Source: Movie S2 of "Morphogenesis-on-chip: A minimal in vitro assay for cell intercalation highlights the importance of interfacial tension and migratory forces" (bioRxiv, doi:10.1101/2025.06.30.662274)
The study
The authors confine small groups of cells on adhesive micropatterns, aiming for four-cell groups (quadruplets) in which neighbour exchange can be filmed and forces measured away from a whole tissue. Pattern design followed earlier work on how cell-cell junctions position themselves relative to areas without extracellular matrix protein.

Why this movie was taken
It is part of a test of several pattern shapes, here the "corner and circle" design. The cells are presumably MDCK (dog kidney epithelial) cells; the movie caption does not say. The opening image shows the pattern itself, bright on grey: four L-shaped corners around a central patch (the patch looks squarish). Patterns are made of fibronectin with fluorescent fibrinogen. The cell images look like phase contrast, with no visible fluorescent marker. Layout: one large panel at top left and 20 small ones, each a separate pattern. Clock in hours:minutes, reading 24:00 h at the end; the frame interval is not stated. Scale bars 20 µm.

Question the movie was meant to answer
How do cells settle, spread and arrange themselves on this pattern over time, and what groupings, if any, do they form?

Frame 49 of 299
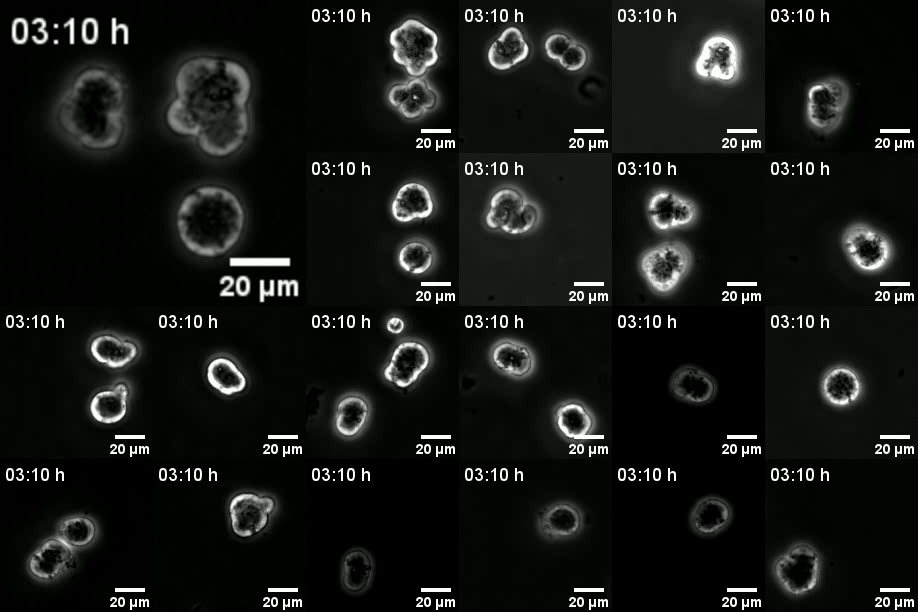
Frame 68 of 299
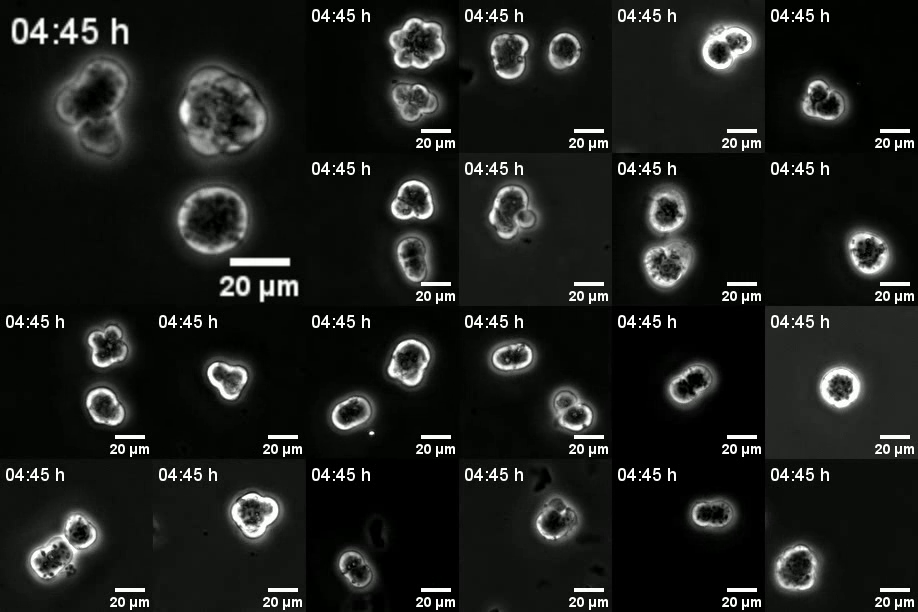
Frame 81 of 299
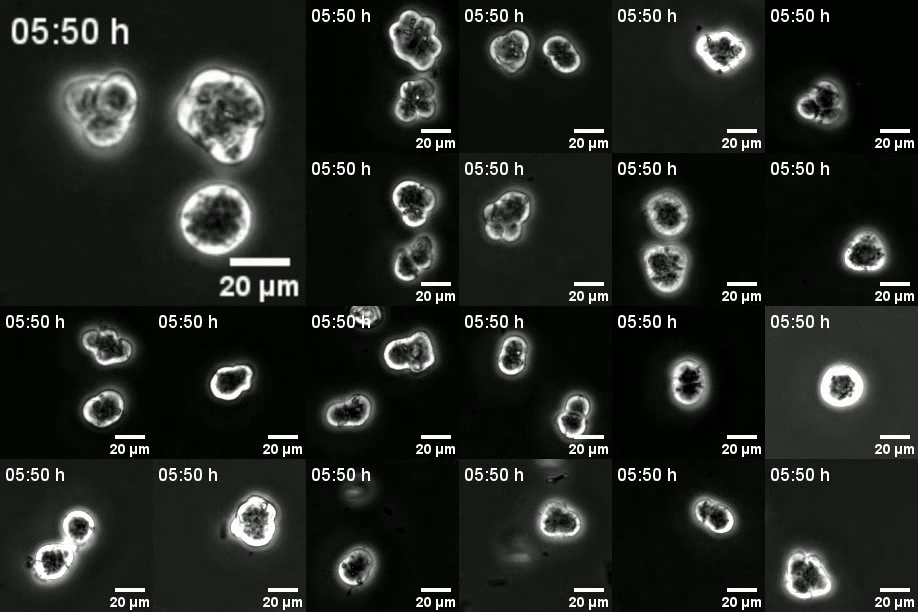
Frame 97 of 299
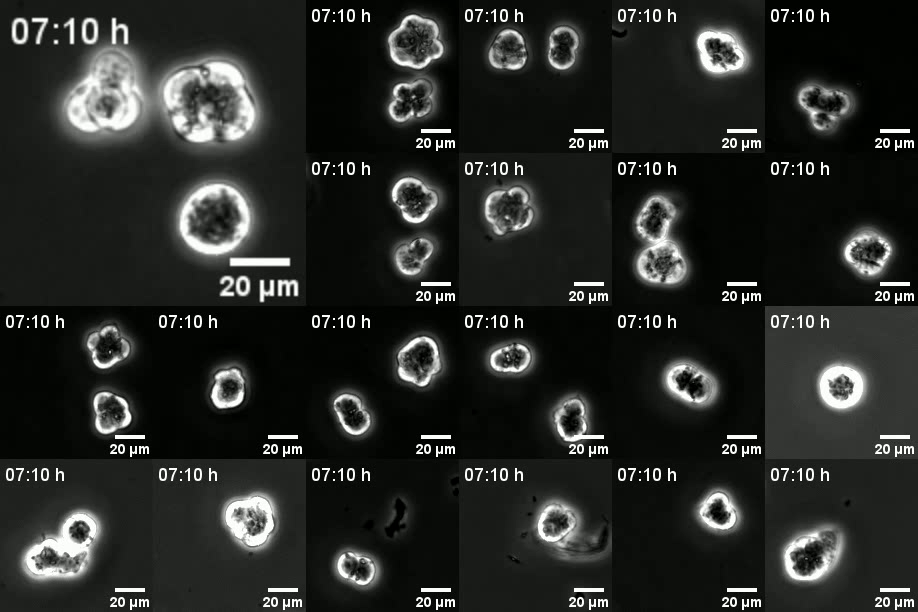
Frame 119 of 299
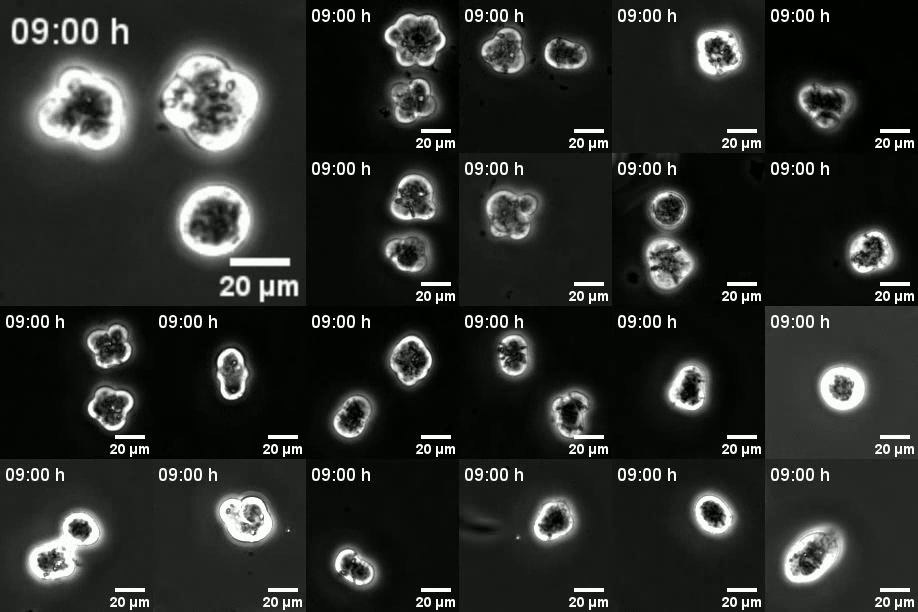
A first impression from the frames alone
Clumps enlarge and gain lobes over a day without flattening. Frames: the biggest clump is clearly larger at 24:00 than at 03:10. The third-row clump goes from a near-round or heart-shaped body (00:00-00:35) to four lobes (04:45-09:05) and then about five or six (16:10-24:00). Several two-lobed bodies end with three to five lobes. Established: cycle progression in most epithelial cells depends on matrix anchorage and spreading, though cell-cell contact can support survival. Inference: cells may be dividing with only a tiny matrix foothold. Lobe count varies with turning, and stronger halos widen outlines, so this is not proof of division.

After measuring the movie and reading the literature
Rounded cell clumps enlarge on tiny footholds
In 17 of the 18 fields where cells did not visibly spread, small balls of kidney cells on isolated protein spots took up at least a tenth more area after a day, but whether their cells divided, swelled or flattened slightly is untested.

The decisive tests cannot be run on this movie: there is no nuclear label and no depth information. What follows is about projected size.

On the corner-and-circle pattern the cells rarely make flat groups. They sit as rounded, slowly turning clumps, mainly on one L corner or the central patch. Those islands measure about 118-131 and 203 square micrometres.

The clumps enlarge. Of 18 panels without visible spreading, 17 gain more than a tenth in area over the day, and 14 still do so when counting only after display brightness has mostly settled; four hardly change. In the three panels found to have constant contrast, all three grow. The cleanest traced clump, upper in the third-row first panel, rises from 427 to 758 square micrometres, its lower neighbour from 494 to 687. The big clump in the main panel rises from 607 to 913, against 401 to 460 for a round body in the same field. A second round body, r3c6, rises from 433 to 689 before it spreads, in a panel that brightens strongly. Brightening, swelling or cell growth could explain that, so panels that brighten are weak evidence.

The lobe claim fails as a measure of cell number. The cited clump reaches four lobes in every three-hour window, including the first, and its fourth lobe at frames 65-66 appears as the clump turns. A clear two-cell figure in another panel blurs about 15 minutes later, and sudden lobes in r4c5 subside. None of five clumps viewed closely gave an unambiguous mitosis. Flattening is not absent either: three of 21 panels send out thin sheets or elongate.

Movie S3 repeats the enlargement in three of four rounded off-bar clumps beside spread cells; one shows successive dark cores with no arrival seen before about 14 hours. Contrast was not checked there. Movies S1 and S4 have only spread groups.

I think growth with some division is likeliest, but it is inferred. Slight flattening, fluid swelling, or growth without division remain open.

The preprint says the pattern lacked connected spreading area and that MDCK cells attach and divide before use; I found no mention of clump growth. Figure 1 shows only the cross pattern. The nearest paper opened already shows that cycling cells complete the cycle while rounded and without focal adhesions (PMC3535415). What is left as new is the setting, not the principle.

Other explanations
1) Brightness or halo change: contributes x1.15 in the large panel and perhaps up to x1.59 in r3c6; rejected as sole cause by the 3 contrast-constant panels. About 5% as sole cause.
2) Flattening at constant volume: seen in 3 of 21 panels; slight flattening in the rest cannot be excluded without z. About 15%.
3) Fluid swelling, lumen formation, or cell growth without division: r3c6 may be an example; untested. About 20-25% as main cause.
4) Capture of floating or neighbouring cells: possible in r3c3, the large panel and r4c1; not seen in the clumps followed. About 5%.
5) Lobe change is rotation and compaction, not cell number: about 60% for the cited lobe change.

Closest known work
OPENED: PMC3535415 (Margadant 2012, passages): cycling mammalian cells pass G1, S, G2 and M while rounded, without focal adhesions or spreading, if MAPK is active. Same: spreading not needed by cycling cells. Differs: rounding by actin drugs, not tiny islands; not clumps. What is left as new: only the setting, namely enlargement of untreated MDCK clumps on single small islands, division unproved.
ABSTRACT ONLY: PMC2820017 aggregation promotes tumour-cell survival and proliferation in suspension; differs: tumour cells, no island. PMC11609601 a single epithelial cell in matrix proliferates into a cyst; differs: embedded in matrix. PMC4571640 MDCK form 3D structures on viscous Matrigel; differs: contractile remodelling. PMC9810539 keratinocyte clusters in suspension; concerns differentiation.
Leads recalled, not found by search: Streichan 2014, Puliafito 2012, Chen 1997, MDCK suspension cysts.

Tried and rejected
Threshold areas over the whole movie: inflated by brightening, so repeated with steepest-edge outlines, a settled-brightness window and control bodies. One control (r3c6) did not stay constant, which weakens all brightening panels. Lobe count as cell number: unreliable. Dense search for mitoses in large-panel left clump, r3c1 upper, r3c3 lower, r4c5 and the S3 clump: 0 of 5 unambiguous. r4c5 lobes at 18:15-18:20 and 18:55 subside by 19:10. S3 r2c3 and r4c3 last windows (113 and 568 um2) include frames after blanking and were discarded. Not run: contrast check in the other 16 small panels and in S3.

